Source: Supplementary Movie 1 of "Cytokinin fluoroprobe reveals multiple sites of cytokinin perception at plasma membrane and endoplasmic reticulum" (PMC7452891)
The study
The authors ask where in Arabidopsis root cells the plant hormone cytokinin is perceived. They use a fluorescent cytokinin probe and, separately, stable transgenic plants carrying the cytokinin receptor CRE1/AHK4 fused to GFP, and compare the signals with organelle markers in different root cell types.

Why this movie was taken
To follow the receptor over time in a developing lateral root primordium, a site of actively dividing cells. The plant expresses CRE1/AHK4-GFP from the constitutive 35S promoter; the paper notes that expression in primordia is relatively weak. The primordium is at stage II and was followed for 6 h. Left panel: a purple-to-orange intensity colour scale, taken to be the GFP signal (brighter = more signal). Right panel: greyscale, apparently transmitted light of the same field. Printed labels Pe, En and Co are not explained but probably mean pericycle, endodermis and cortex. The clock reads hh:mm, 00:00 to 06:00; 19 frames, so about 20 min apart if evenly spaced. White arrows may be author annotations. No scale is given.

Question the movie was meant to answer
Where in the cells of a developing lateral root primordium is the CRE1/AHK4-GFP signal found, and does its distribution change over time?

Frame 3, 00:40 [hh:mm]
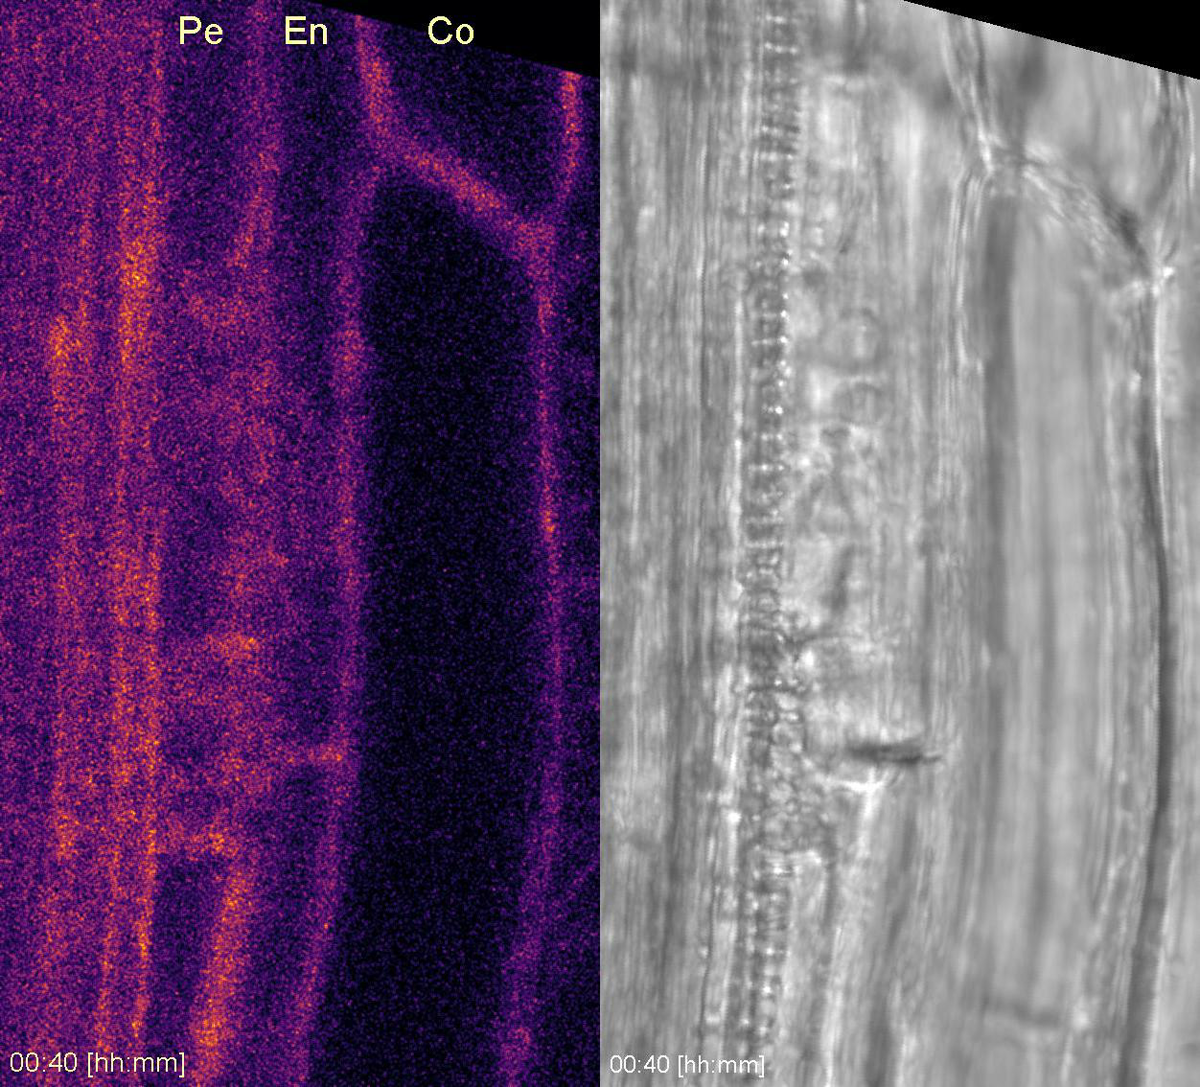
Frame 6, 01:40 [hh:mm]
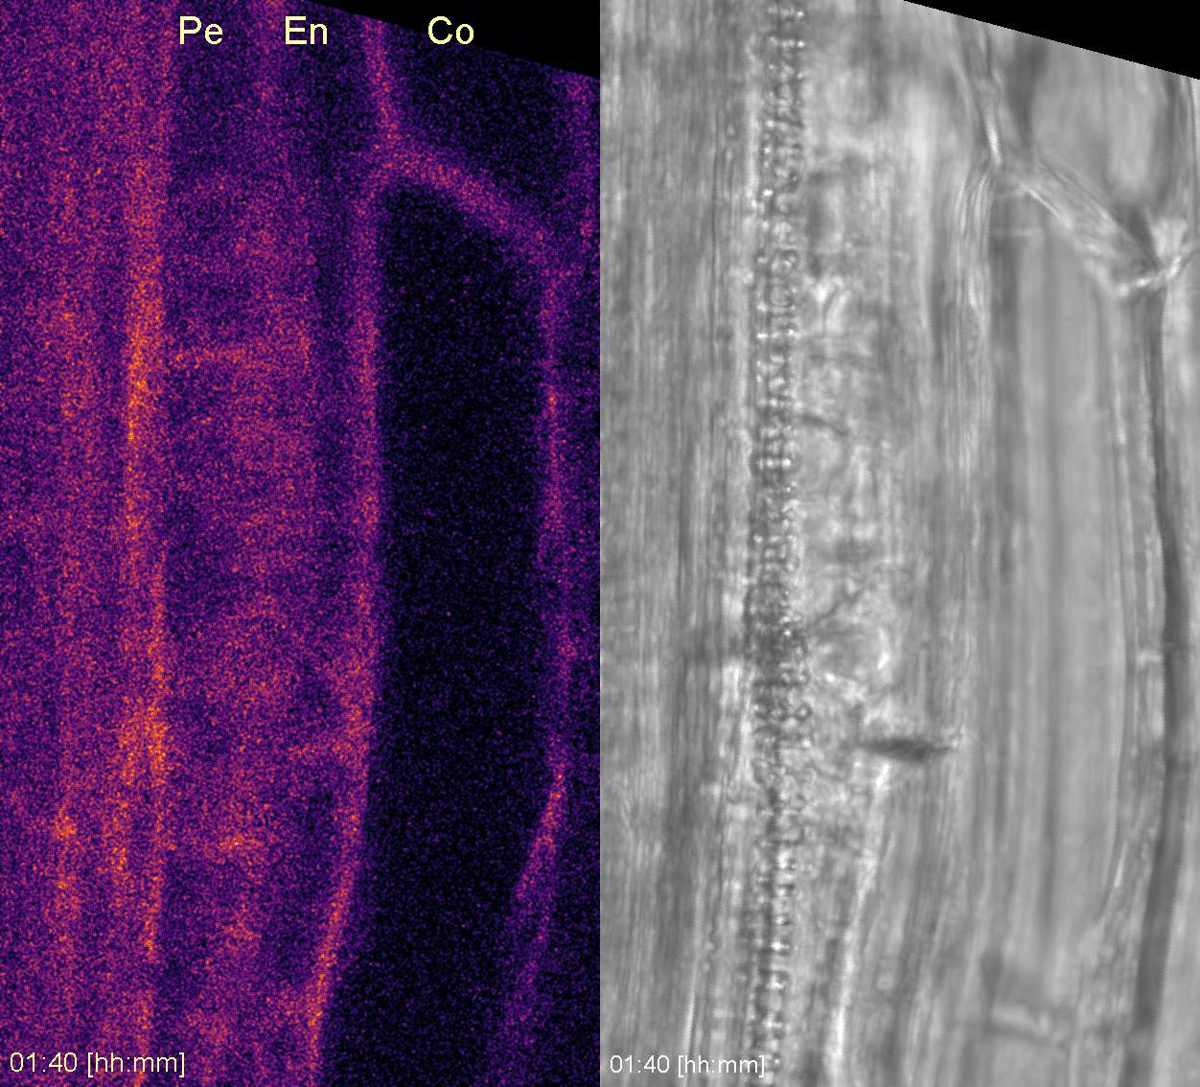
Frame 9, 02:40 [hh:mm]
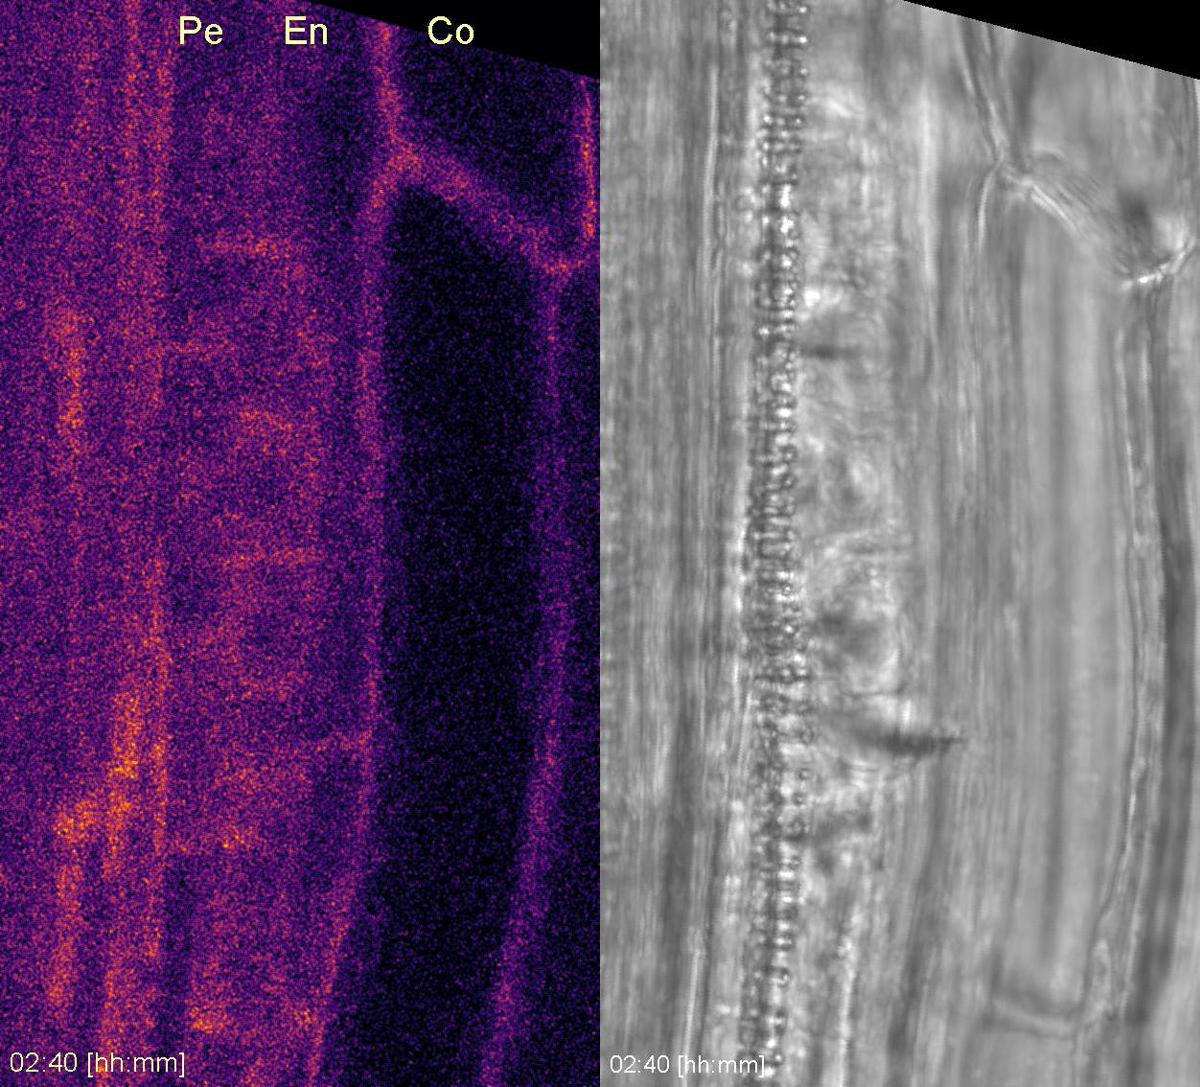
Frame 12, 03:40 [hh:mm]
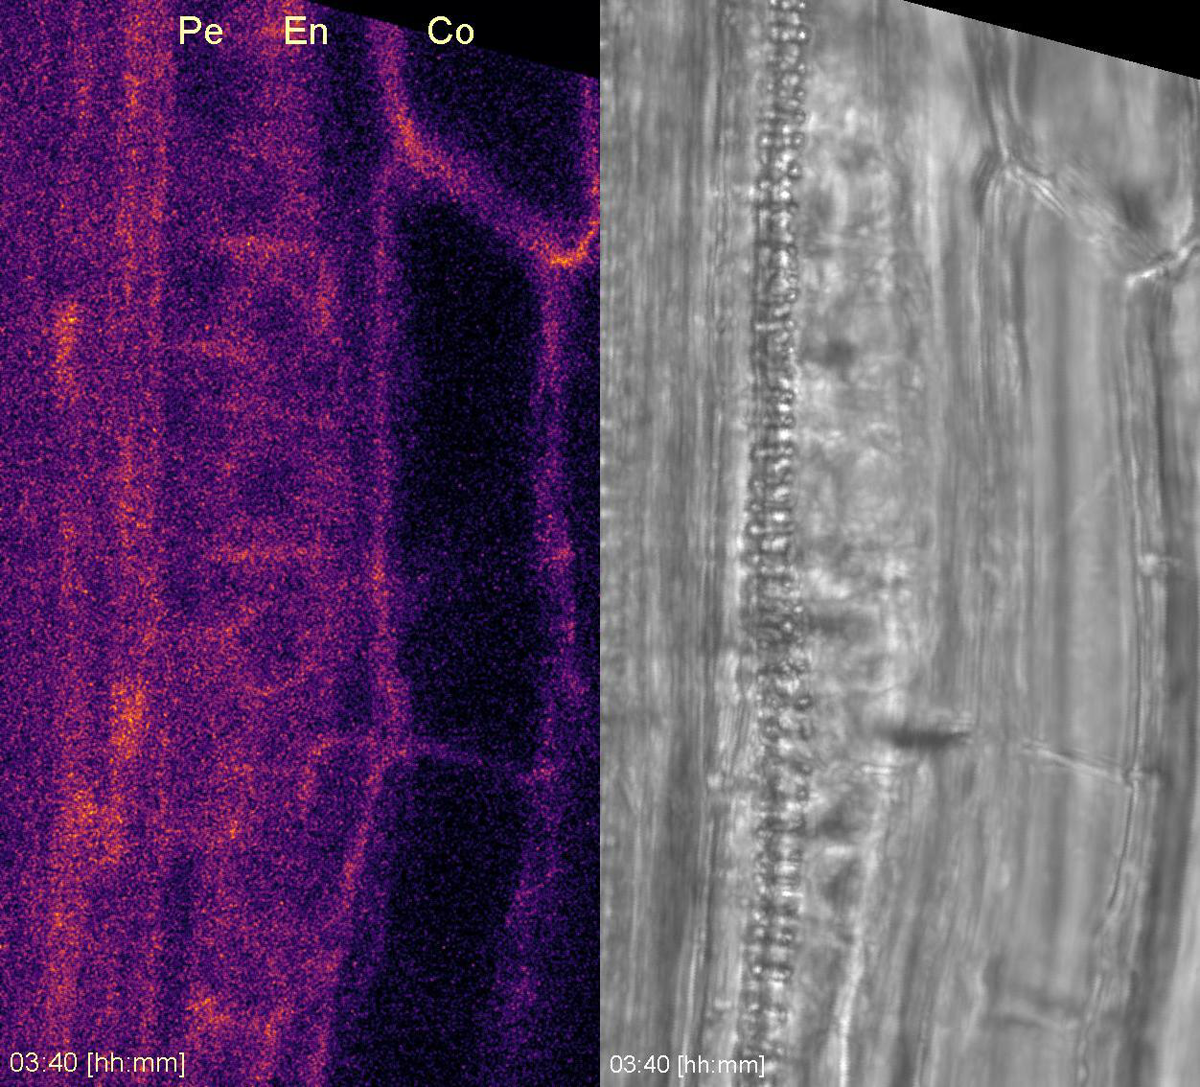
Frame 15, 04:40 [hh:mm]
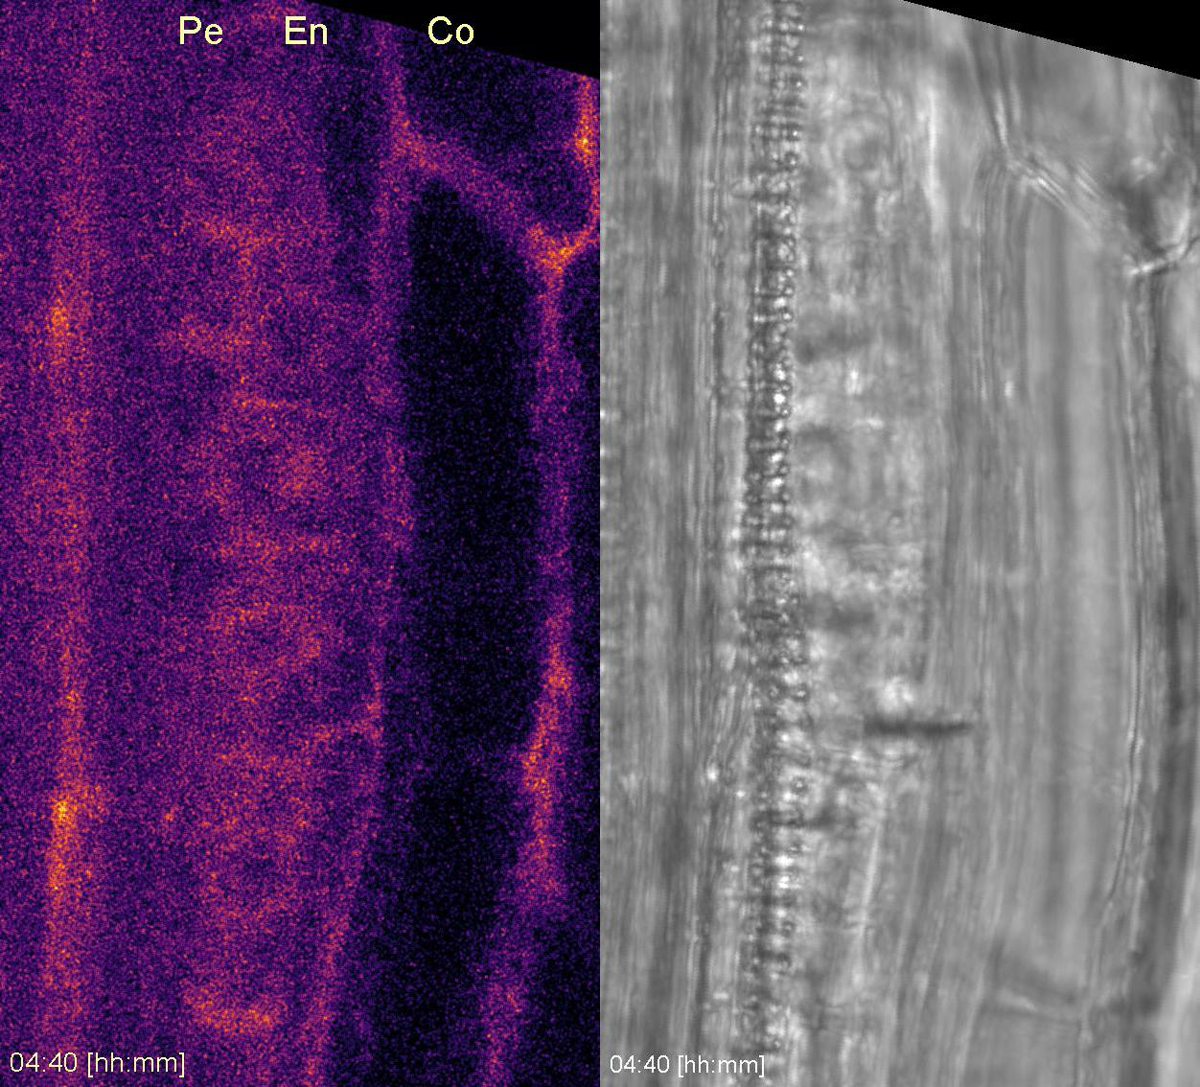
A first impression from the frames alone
CRE1/AHK4-GFP bursts onto forming cell plates in both division orientations, then fades within one 20 min interval. Seen: a bright thin transverse line at 01:00 and two bright lengthwise bars at 05:00 (all arrowed). Each follows loss of a round nuclear outline and each is much dimmer one frame later. The transverse line is thin and nearly even with one brighter end; the lengthwise bars are broader with bright ends. Known: vesicles and ER both gather at plates and at the phragmoplast margin. Inference: receptor concentrates only during cytokinesis, and the two patterns probably show different plate stages. Secretory delivery and ER crowding would look alike here.

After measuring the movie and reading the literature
Hormone receptor briefly brightens on new cell walls
In one young side root, three forming partitions between dividing cells carried a fluorescent cytokinin receptor brightly in one frame and more weakly 20 minutes later; the authors themselves marked these three with arrows and reported the signal.

When a plant cell divides it builds a new wall from the middle outward, the cell plate. The finding says a cytokinin receptor fused to GFP floods these plates, in both orientations, then fades within 20 min.

What cannot be tested comes first. The movie has no ER, vesicle or microtubule marker and no z-stack, so whether the receptor is delivered to the plate or merely crowds there with ER is open.

The brightening itself is real in 3 of 3 arrowed plates. At 01:00 a thin transverse line stands 69 display levels above its flanks, from about zero, and drops to 18; at 05:00 two lengthwise bars in neighbouring cells rise to about 44-46 and drop to 22-24. The transverse line outranks every other transverse feature. Gain, saturation, drift and overall focus do not explain it.

Several measurements narrow the claim. Two other wall lines became clear during the movie without a burst, so it is 3 of 5 lines, not a rule; those two may be older walls entering focus, or plates whose bright stage was missed. Preceding loss of the nuclear outline is measured at 1 of 3 sites; at the lengthwise sites it rests on eye only. An endodermal wall flared by 43 levels in one frame, and vascular strands rivalled the long bars in the search. The plates do not go dark: a quarter to a half of the contrast stays, and the long bars lose only 36-44% of integrated signal. Bright ends occur at 3 of 4 bar ends, too few to read a stage.

The best explanation is normal cytokinesis: receptor-bearing membrane gathers at the plate and thins out as it becomes a wall. The paper's own profiles show the receptor with FM4-64 on an expanding plate, and Arabidopsis is known to send both newly made and endocytosed cargo to the division plane. ER crowding remains a serious rival: maize ER markers gather there too, and the source figures I viewed test the ER marker only away from plates. The line is also strongly overexpressed.

The finding belongs to the authors. The movie legend says the arrows mark receptor at the plate, the text reports it for this movie, and Fig. 4c-f and Supplementary Fig. 6g show it in the root meristem. What is left is a coarse time course and a remark on orientation, from three plates in one primordium. Real, already reported, low interest.

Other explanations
1. ER crowding at phragmoplast/plate without receptor targeting (0.25 as sole cause; probably contributes). For: AHK4-GFP labels nuclear-envelope ER; in maize an ER membrane marker accumulates at the plate and an ER lumen marker near or in the plate and in the phragmoplast; the long bars are broad. Against: thin transverse line and FM4-64 coincidence, neither excluding adjacent ER. Untested here.
2. Old wall passing through focus (0.05 for the transverse plate, 0.1 for the long ones). Against: transverse contrast about zero before and nuclear ring there two frames earlier; four tracked primordium cross walls changed by at most 11-24 per frame against 70; the long bars changed by 31-43 in core contrast, a different measure; neighbouring fine detail steady. For: endodermal wall flare of 43, two lines appearing without a burst, weak ring evidence at the long sites. Local tilt or focus could explain part of the fade.
3. Display scaling, saturation or noise (<0.01 transverse; about 0.02 long): stable levels; long-bar search is not specific outside the primordium.
4. Thin line and end-bright bars are different plate stages (0.4, inference): 1 line and 2 bars, 3 of 4 ends bright; tilt or blur fits too.
5. The two non-bursting lines are new walls whose bright stage fell between frames (cannot tell): would fit a short burst, equally fit walls that never burst or enter focus.

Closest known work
PMC7452891 (source; passages and figures opened): same receptor, movie and plates. Left over: only a rough time course and the note that both orientations are seen (1 transverse, 2 lengthwise).
PMC3979144 (passages opened): endocytosed and newly made cargo, e.g. PIN1 and PEN1, goes to the division plane through BIG1-4; cycling proteins accumulate preferentially at the plate. Same rule, other cargo.
PMC10360171 (passages opened): maize ER markers at plate/phragmoplast in telophase; plate:PM ratios 0.46 (PIN1) and 0.79 (PIP2). Supports the ER rival and shows PM cargo need not be plate-enriched.
PMC7453015 (companion, passages opened): AHK4-GFP and AHK3-GFP partly non-ER and at cell surface; no cell-plate passage returned.

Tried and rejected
Frame gain and saturation: rejected. Drift: 0-3 px in y and 2-5 px in x near frame 4, too small. Whole-field focus jump: not seen in fine-detail contrast; local focus not excluded. Old wall refocusing: rejected as the source of the transverse line, less firmly for the long bars. Ring score at three sites: positive control works at the transverse site only; inconclusive at the long sites. 'Every new wall bursts': not supported, 3 of 5 lines. Unarrowed bursts: endodermal wall flare and vascular strands, no further clear plate; longitudinal list truncated. Transmitted light as independent proof: too ambiguous. Plate stage from shape: not decisive.

